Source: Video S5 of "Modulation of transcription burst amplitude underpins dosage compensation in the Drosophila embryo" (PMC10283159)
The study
The authors film nascent transcription of four X chromosome genes in living male and female Drosophila embryos, to ask how transcription is adjusted between the sexes (dosage compensation).

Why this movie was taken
It is the representative male embryo for mew (multiple edematous wings), a gene that earlier RNA-seq found is not effectively compensated. 24 MS2 loops sit in the first intron of the endogenous gene, in a single copy. Magenta: His-RFP, marking nuclei. Green: MCP-GFP, which binds MS2 loops in nascent RNA, so a bright spot in a nucleus is an active transcription site, brighter with more transcribing polymerases. Single panel, dorsal view, maximum intensity projection (50 planes, 0.7 µm apart), 40x spinning disk. The caption refers to nuclear cycle 14. About 24 s per frame; printed clock 0 to about 61 min. Scale bar 20 µm.

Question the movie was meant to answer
When and in which nuclei is mew transcribed in a male embryo, and how does the signal change over time?

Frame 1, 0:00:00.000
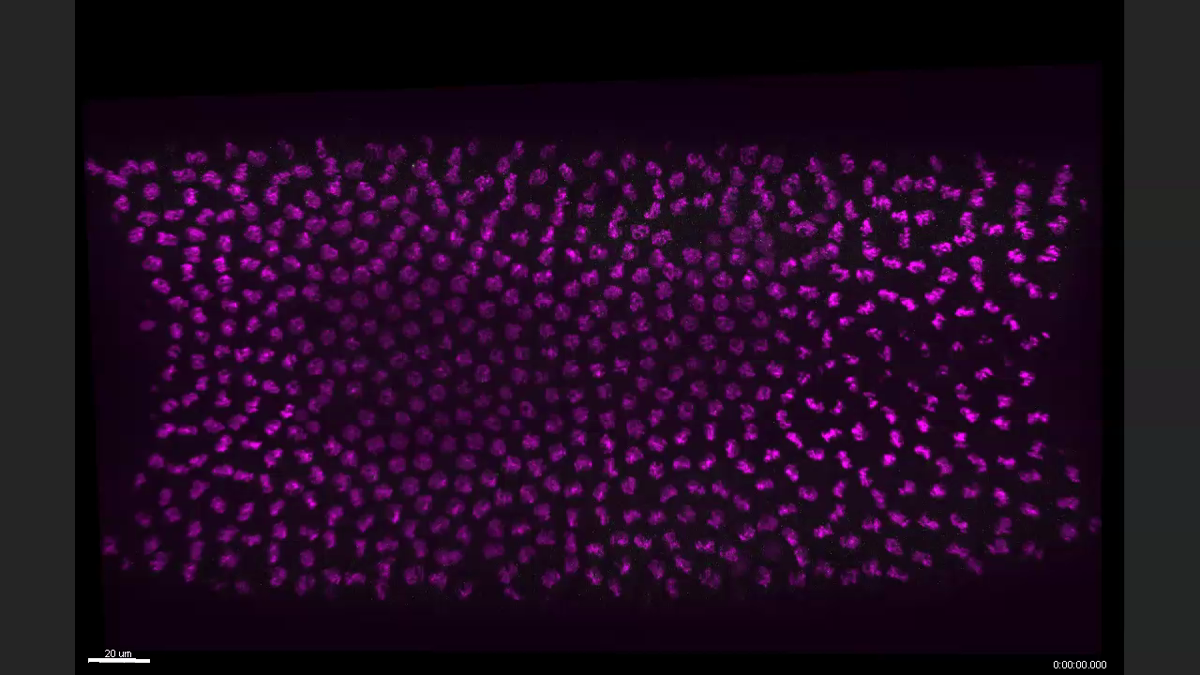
This is a Drosophila embryo still built as a syncytium: hundreds of nuclei share one cytoplasm just beneath the surface and divide almost together, before membranes enclose them as cells during cycle 14. Being male, each nucleus carries a single X and so one copy of mew, which encodes the integrin subunit αPS1. When RNA polymerase II passes the MS2 loops in the first intron, MCP-GFP gathers on the nascent RNA, so each active nucleus should show at most one spot, or briefly a doublet after replication. Later in development males raise X output through the MSL complex, but that complex is not detected on DNA until after the blastoderm stage, so any compensation this early probably uses another route [PMC3035605]. Earlier RNA-seq suggested that mew is poorly compensated; the movie can show where and when this single copy fires, and its strength can be compared with females.

At present the nuclei are in mitosis, probably the thirteenth, given their spacing and the cycle 14 recording to come. His-RFP marks compact, irregular chromatin, with bar-like metaphase plates toward both ends of the field and rounder, dimmer, less condensed nuclei in the middle. That gradient fits a mitotic wave in which the ends lead. No convincing mew transcription spots are visible, as expected while condensed chromosomes are silenced and unfinished transcripts are aborted.

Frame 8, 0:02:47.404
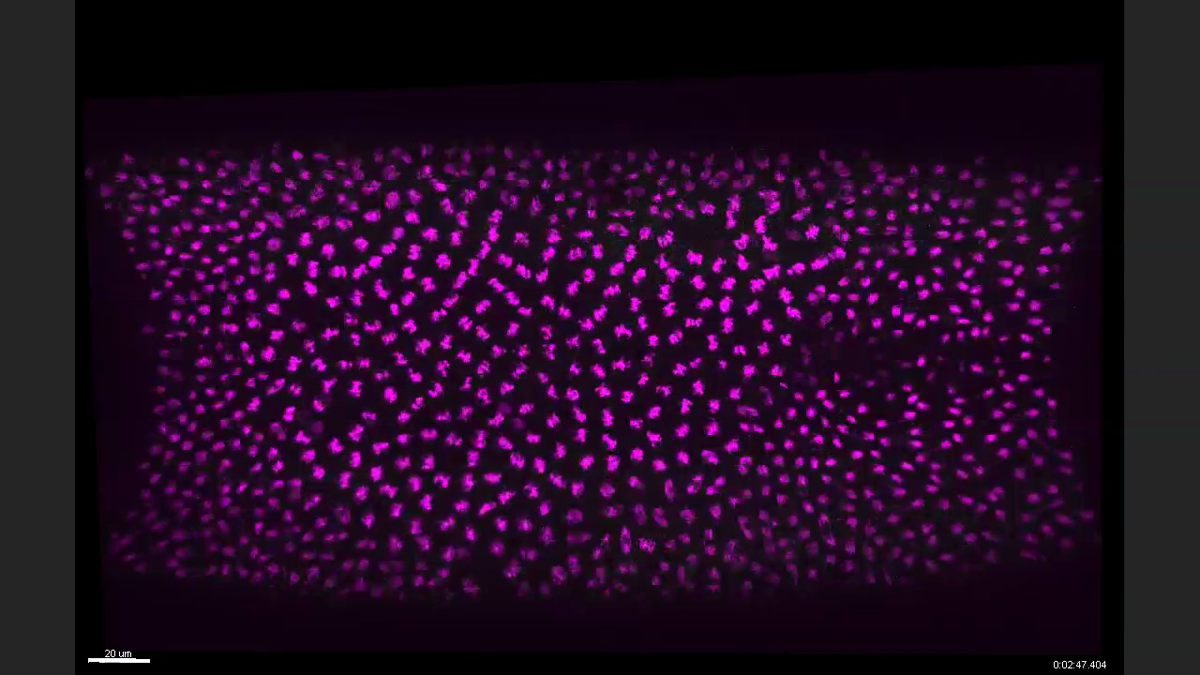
The nuclei are pushing through mitosis as a travelling wave, with the ends of the embryo well ahead of the middle. Sister chromatids separate first at the end with the most compact plates, around 1.5 minutes, where His-RFP resolves into paired smaller masses and the nuclei become much denser. This anaphase front then moves inward by roughly 40 µm in just over a minute. The opposite end and the lateral edges follow by 2:47, while the central nuclei have only condensed from dim, rounded chromatin into bright metaphase figures.

Because the nuclei share one cytoplasm, diffusible Cdk1 regulators probably couple neighbours, as shown in other syncytial embryos. Each region then triggers the anaphase-promoting complex, which releases sister cohesion, after a similar delay.

mew still shows no convincing MCP-GFP spots, even in the newly separated daughters, whose chromatin remains compact. These end nuclei should enter cycle 14 slightly before the central ones, so spot timing needs comparing against each region's own mitotic exit.

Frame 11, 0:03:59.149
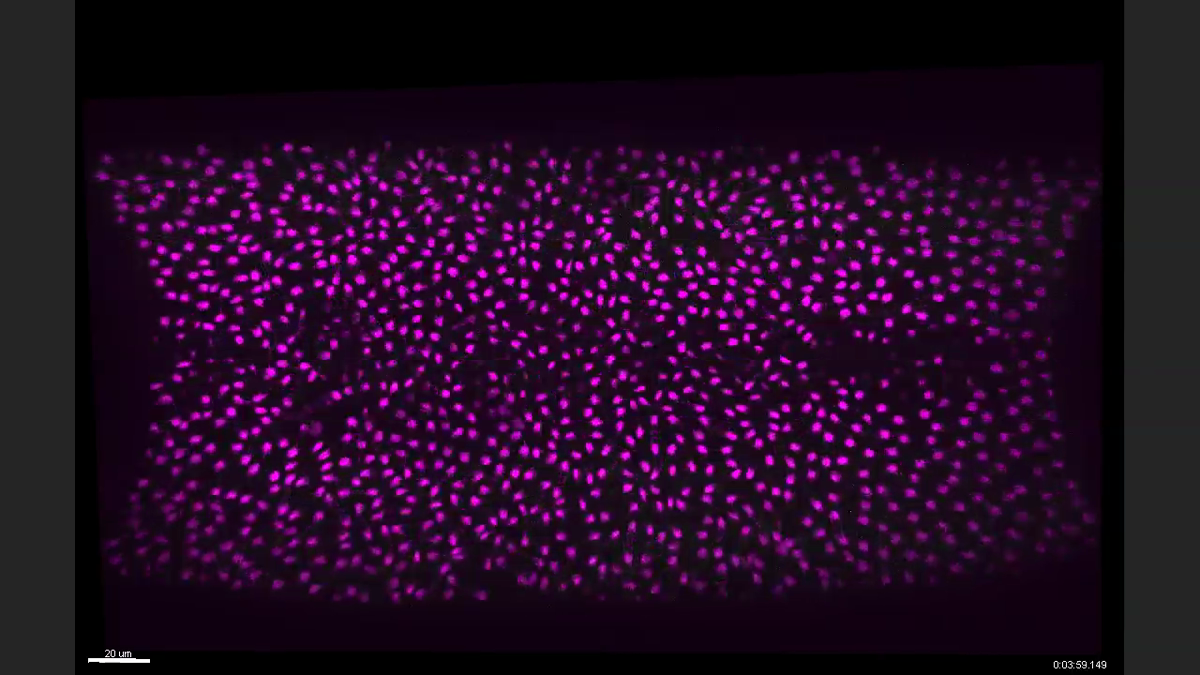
The last nuclei have now split, so the whole visible syncytium has completed sister separation and is leaving mitosis, probably the thirteenth. At 2:47 the centre was still filled with broad chromosome figures. The anaphase fronts then converged, leaving by 3:35 only an off-centre patch unseparated, on the side away from the leading end. By 3:59 that patch too holds small, closely spaced daughter masses. The main front covered the central region faster than its earlier 40 µm per minute, perhaps because these nuclei were already near their own anaphase threshold and needed little signal from neighbours.

At the leading end, His-RFP is dimmer and rounder, fitting early telophase decondensation as Cdk1 activity falls and nuclear envelopes rebuild. The centre's still-bright, compact chromatin lags by about two minutes.

No persistent mew spots accompany this. Polymerase probably still has to reload and reach the intronic loops before MCP-GFP can report it.

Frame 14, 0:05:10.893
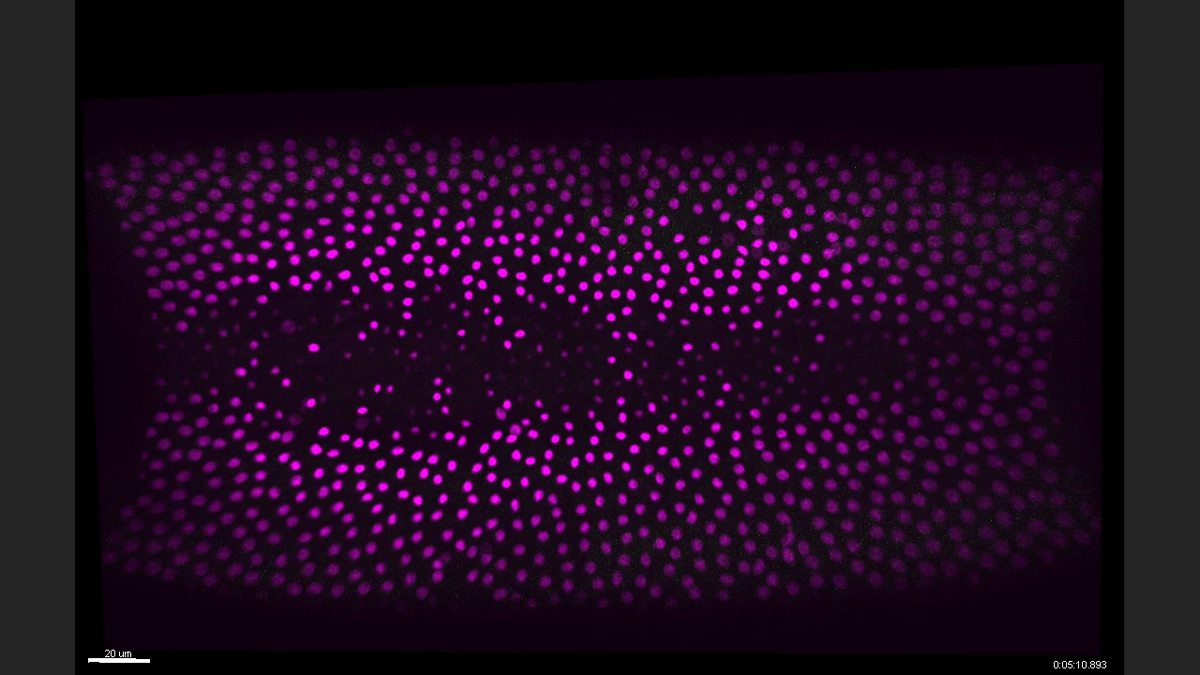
The daughter nuclei are rebuilding as interphase nuclei, so the embryo is entering cycle 14 along the same gradient in which it divided. The ragged telophase masses become smooth ovals and discs by 4:46. At the ends and lateral edges, which separated first, His-RFP is now spread through larger, dimmer nuclei, while nuclei nearer the middle remain small and bright. Falling Cdk1 activity probably lets envelopes reseal and import swell the nuclei, diluting the chromatin signal. The nuclei also settle into a more even array, probably because microtubule asters and the cortical actin network space neighbours apart.

Along the dorsal midline most nuclei shrink to faint dots or vanish after 4:23. A long strip leaving together is more likely nuclei rising above the top imaging plane than dying, so missing mew signal there will be uninterpretable.

No clear mew spots appear elsewhere, even at the leading end, roughly 3.5 minutes after its anaphase.

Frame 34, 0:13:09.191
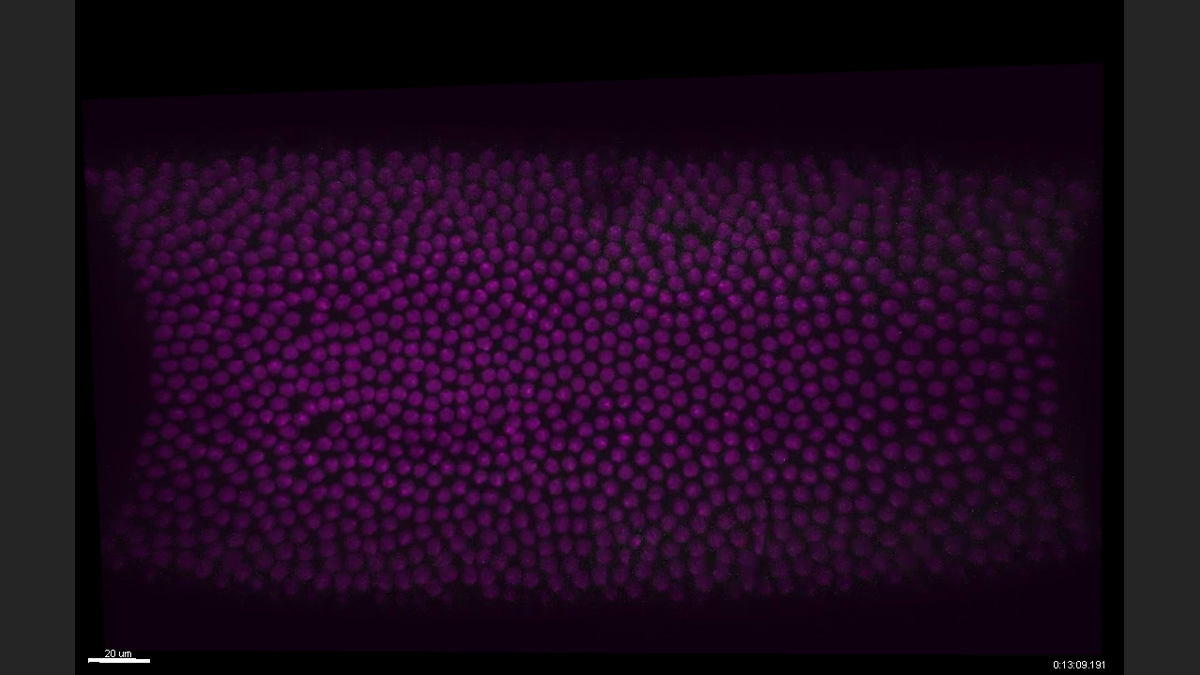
The nuclei have finished decondensing and now form a crowded, nearly uniform interphase layer, as expected of early cycle 14, when they pause and cellularization begins. His-RFP dims and spreads fastest up to about 8 minutes, then changes little, so the mitotic lag of the centre is largely erased. Small brighter patches inside many nuclei are probably heterochromatin.

The dorsal midline nuclei were hidden, not lost: they reappear together as small faint discs by 7:58 and match their neighbours by about 10:21, probably as the cortex settles back into the imaged depth. A few small gaps persist, perhaps where damaged nuclei sank into the yolk.

mew still shows no sustained spots; one bright speck near a lateral edge at 9:10 is gone by 10:21. With open chromatin and loops in the first intron, reloading delay alone is now a weaker explanation. The mew promoter probably still lacks activating input, though weak transcription could go undetected.

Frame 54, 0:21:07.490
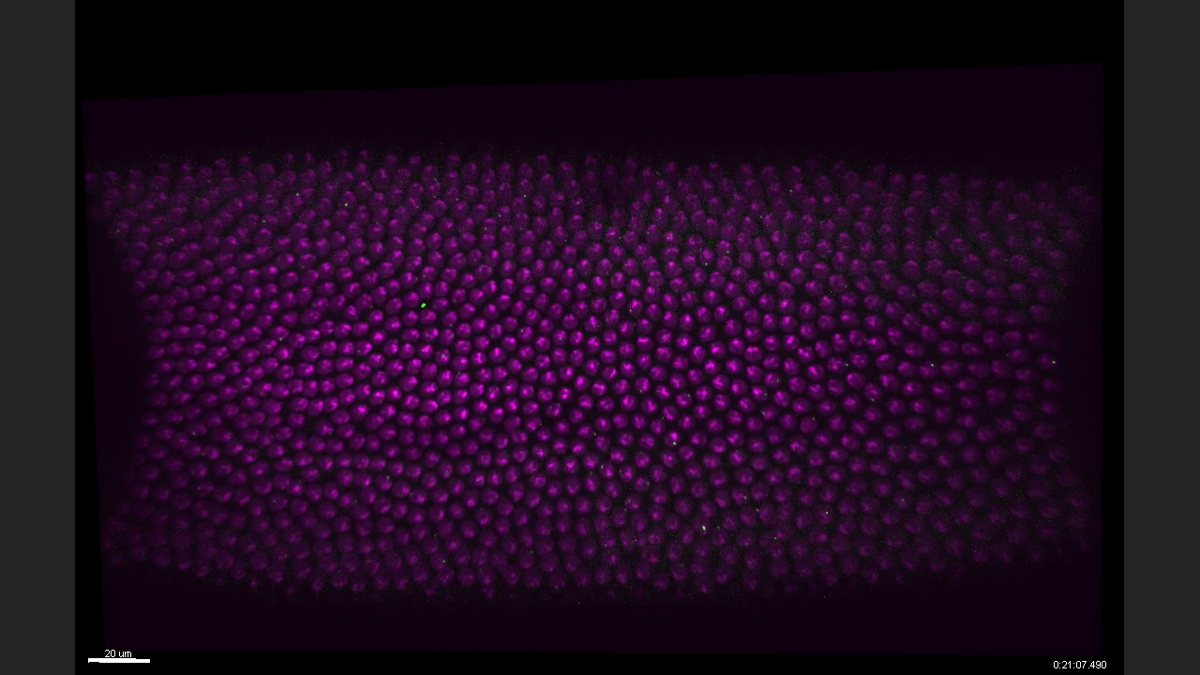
The embryo is switching on its first few mew copies while its nuclei reorganise their chromatin. Faint MCP-GFP puncta appear one by one from about 15–16 minutes and some hold their place for many frames. By 19:08 about 4% of visible nuclei carry one, scattered over the midline region and both flanks, and the number is still rising at 21:07. Their persistence makes them very probably real transcription sites. The earliest therefore fire roughly 12–14 minutes after anaphase, with no obvious lead by the regions that divided first.

Over the same period heterochromatin gathers into compact foci, probably chromocentres, while the rest stays diffuse. His-RFP foci are already somewhat clearer at 14:21 than at 9:34 and clearer again at 19:08, so this looks like a gradual change; its abruptness at 19:08 comes from a periodic refresh of image detail. In other work, HP1 becomes strongly enriched at pericentromeric heterochromatin as the zygotic genome activates [PMC8116211], and replication of satellite repeats is delayed at this stage [PMC5963817].

The nuclear layer also evens out, and neighbours largely close the small gaps, consistent with repacking during cellularization, although membranes are unlabelled. The brightest speck at 21:07, partway between the dorsal midline and one flank, appears abruptly in that single frame, so it is poor evidence for mew.

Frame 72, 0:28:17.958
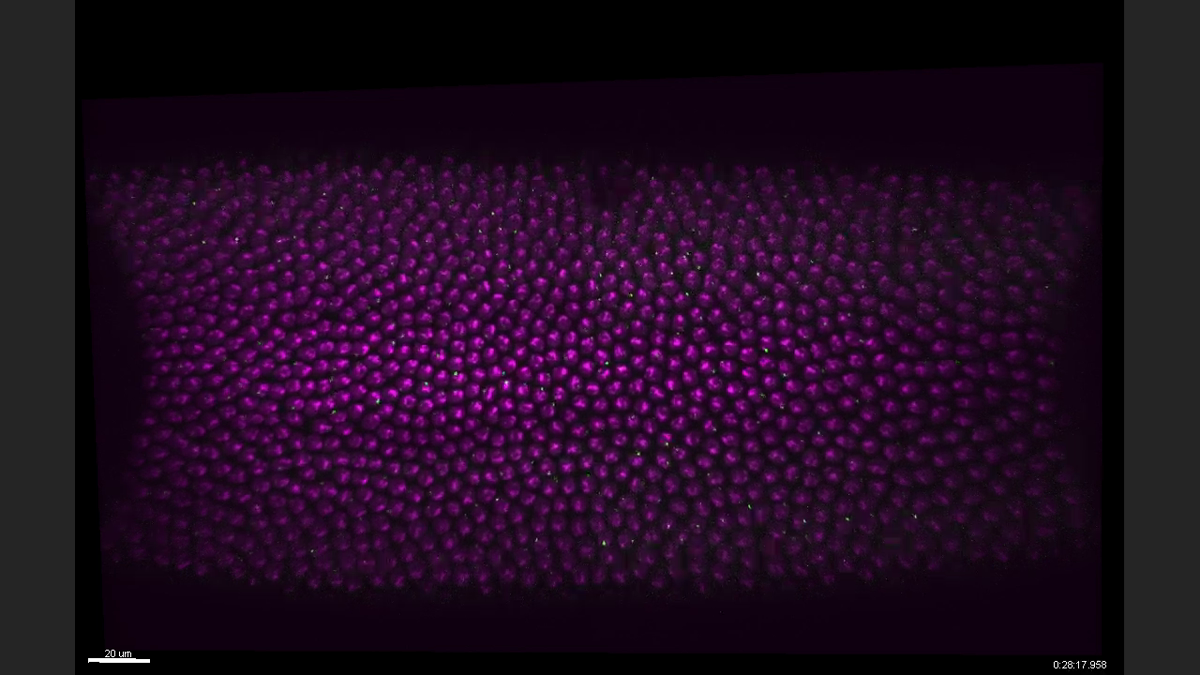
The embryo now has mew on broadly, but only in a minority of nuclei at any moment. MCP-GFP puncta grow from several dozen at 21:07 to about a fifth of visible nuclei by 23:54. The rise is already under way before then, so its apparent jump between 23:30 and 24:42 is exaggerated by a refresh of image detail at 23:54. Many sites hold their place in the same nucleus for minutes, one near the dorsal midline from 23:30 to 28:17, so they are very probably real. Active nuclei almost always show one spot, as expected for a single X.

Active and silent nuclei sit side by side, on the dorsal midline as well as both flanks. Firing is not uniform along the axis: roughly a quarter of nuclei in the middle of the field have a spot, against about one in twenty at either end. Those ends divided first, so onset does not retrace the mitotic wave. Probably an activator reached a permissive level broadly, more so in the middle, while each promoter fires stochastically with weak bursts missed; dimmer detection at the ends could add to the difference.

After about 25 minutes spot number rises more slowly. The bright speck of 21:07 lasted a single frame, which argues against it better than its marginal position, since many lasting spots also lie at nuclear edges. Chromocentres persist throughout.

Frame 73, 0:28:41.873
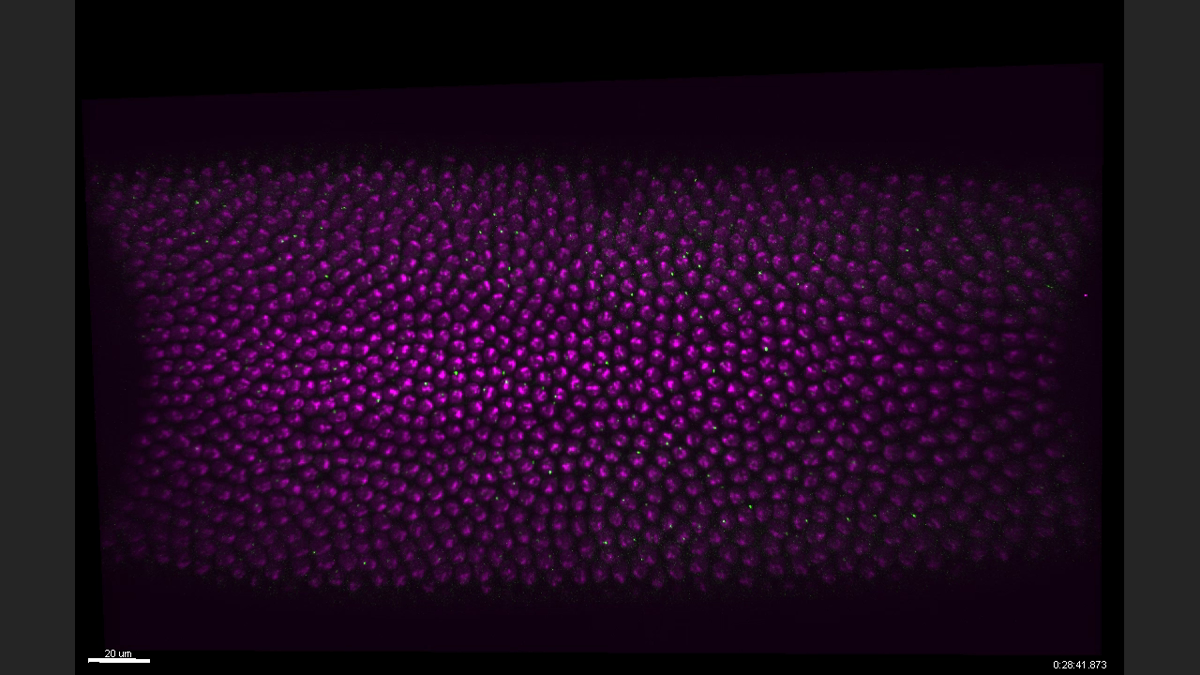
Mew transcription is essentially unchanged over these 24 seconds: the same minority of nuclei stays active. Many MCP-GFP spots keep their place within the same nuclei, including several near the dorsal midline and others toward both lateral sides, with no wave or new territory of activation. That agreement strengthens the case that they are real transcription sites rather than detector noise. It also implies that each active locus carries nascent intronic RNA for longer than one frame, probably because polymerases keep initiating or because unspliced transcripts linger at the gene.

The extra faint puncta and crisper chromocentres come with a sharper, grainier picture across the whole field, including between nuclei, so they are not evidence for a burst of new firing or chromatin compaction. Neighbouring nuclei still differ, as expected if this single X-linked promoter fires intermittently or often stays below detection.

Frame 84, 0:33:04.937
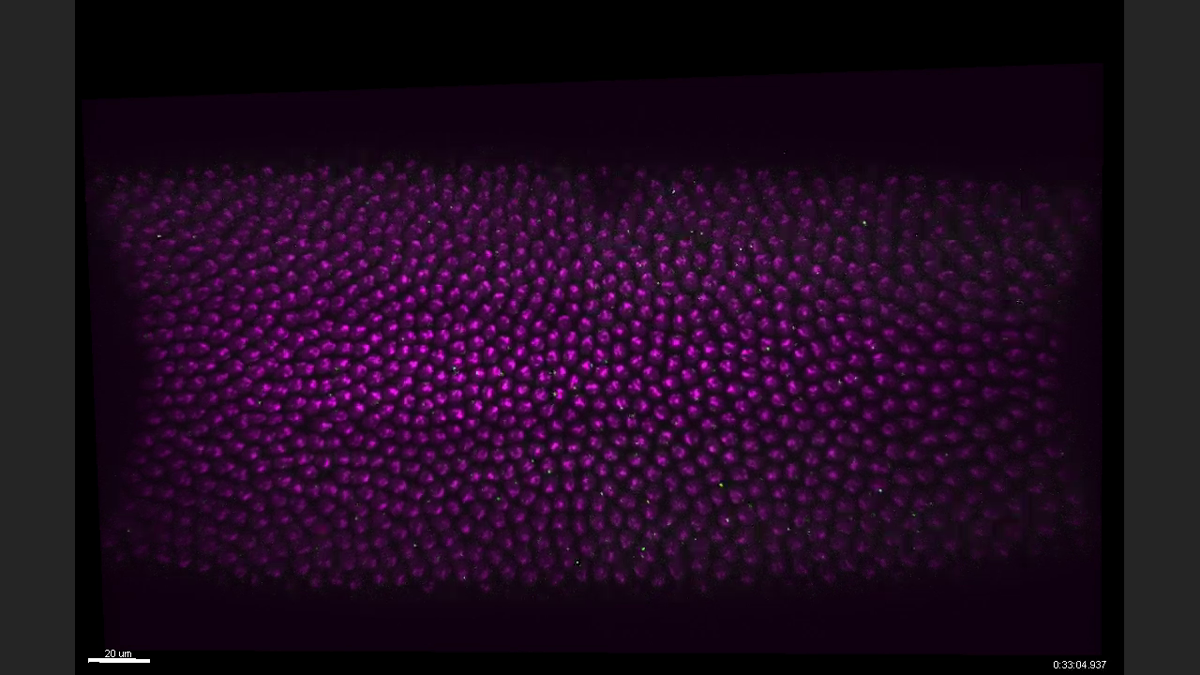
Mew output begins to fall as individual promoters turn over and losses outnumber gains. One lateral nucleus gains an MCP-GFP spot by about 30:17 and keeps it through 33:04, while a nucleus on the opposite side holds a strong spot until at least 31:29 and has lost it by 32:17. One locus near the dorsal midline persists throughout, though weaker. Losses and gains with no obvious sweep across the field fit intermittent promoter activity, probably with bursts lasting minutes as polymerases load and then clear the gene.

About a quarter fewer clear spots remain at 33:04 than at 28:17. The image is equally soft at both times, because its detail fades and refreshes on a fixed cycle, and His-RFP is nearly as bright, so poorer detection alone is an unlikely explanation. This is a partial decline, not a shutdown. A speck at 30:17 lies beyond the nuclear layer and is not a transcription site.

Chromocentres persist and no nuclei divide, consistent with continued cycle 14 interphase. A small dim notch at one lateral edge is slightly clearer, perhaps where nuclei lie deeper.

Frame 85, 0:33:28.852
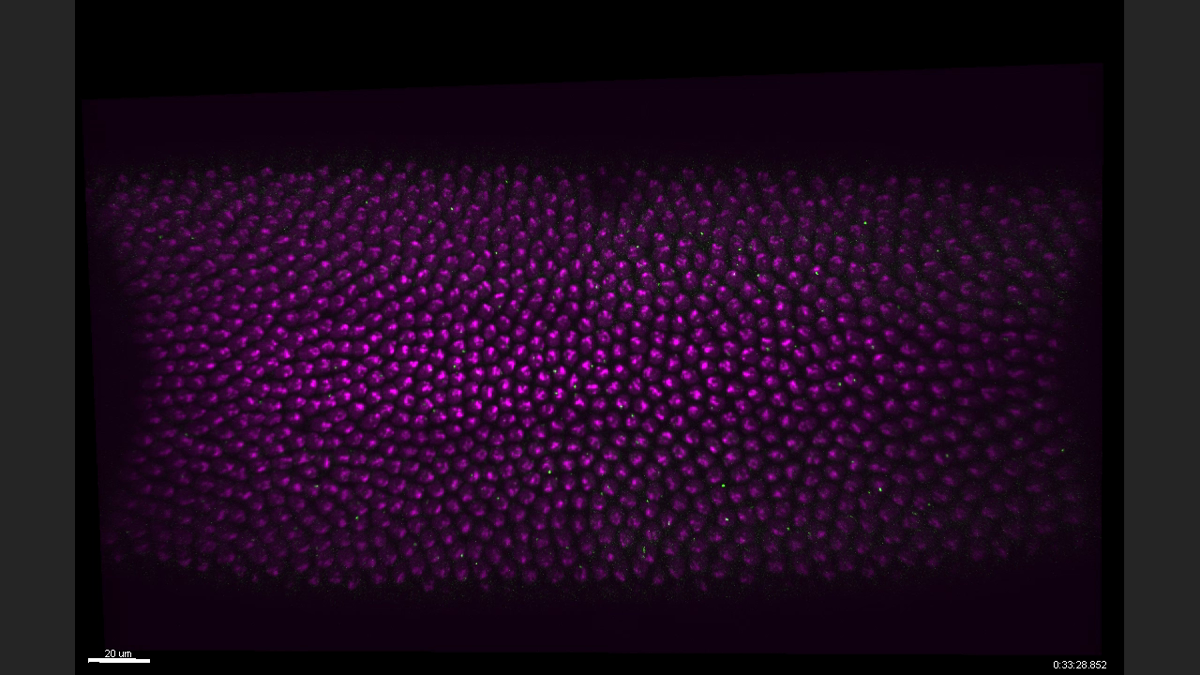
Mew activity has not measurably changed over these 24 seconds. The same scattered minority of nuclei stays active, with MCP-GFP spots holding their place near the dorsal midline and on both lateral sides, so these loci still carry nascent intronic RNA.

The clearer puncta and grain arrive as His-RFP and fine detail sharpen across the whole field, so they are better detection rather than a synchronous burst of firing. This frame is also a fair comparison with the equally sharp 28:41: about 15% of visible nuclei now have a spot, against about 24% then. The decline over the past five minutes is therefore real, and it affects the middle and both flanks alike, as expected if promoters everywhere are reloading less often.

A few spots do differ from the previous frame: one lateral spot is no longer evident, and another on the same side is now clearer. Single-frame differences like these cannot separate promoter switching from flicker. The nuclei keep their chromocentres and spacing, consistent with continued cycle 14 interphase.

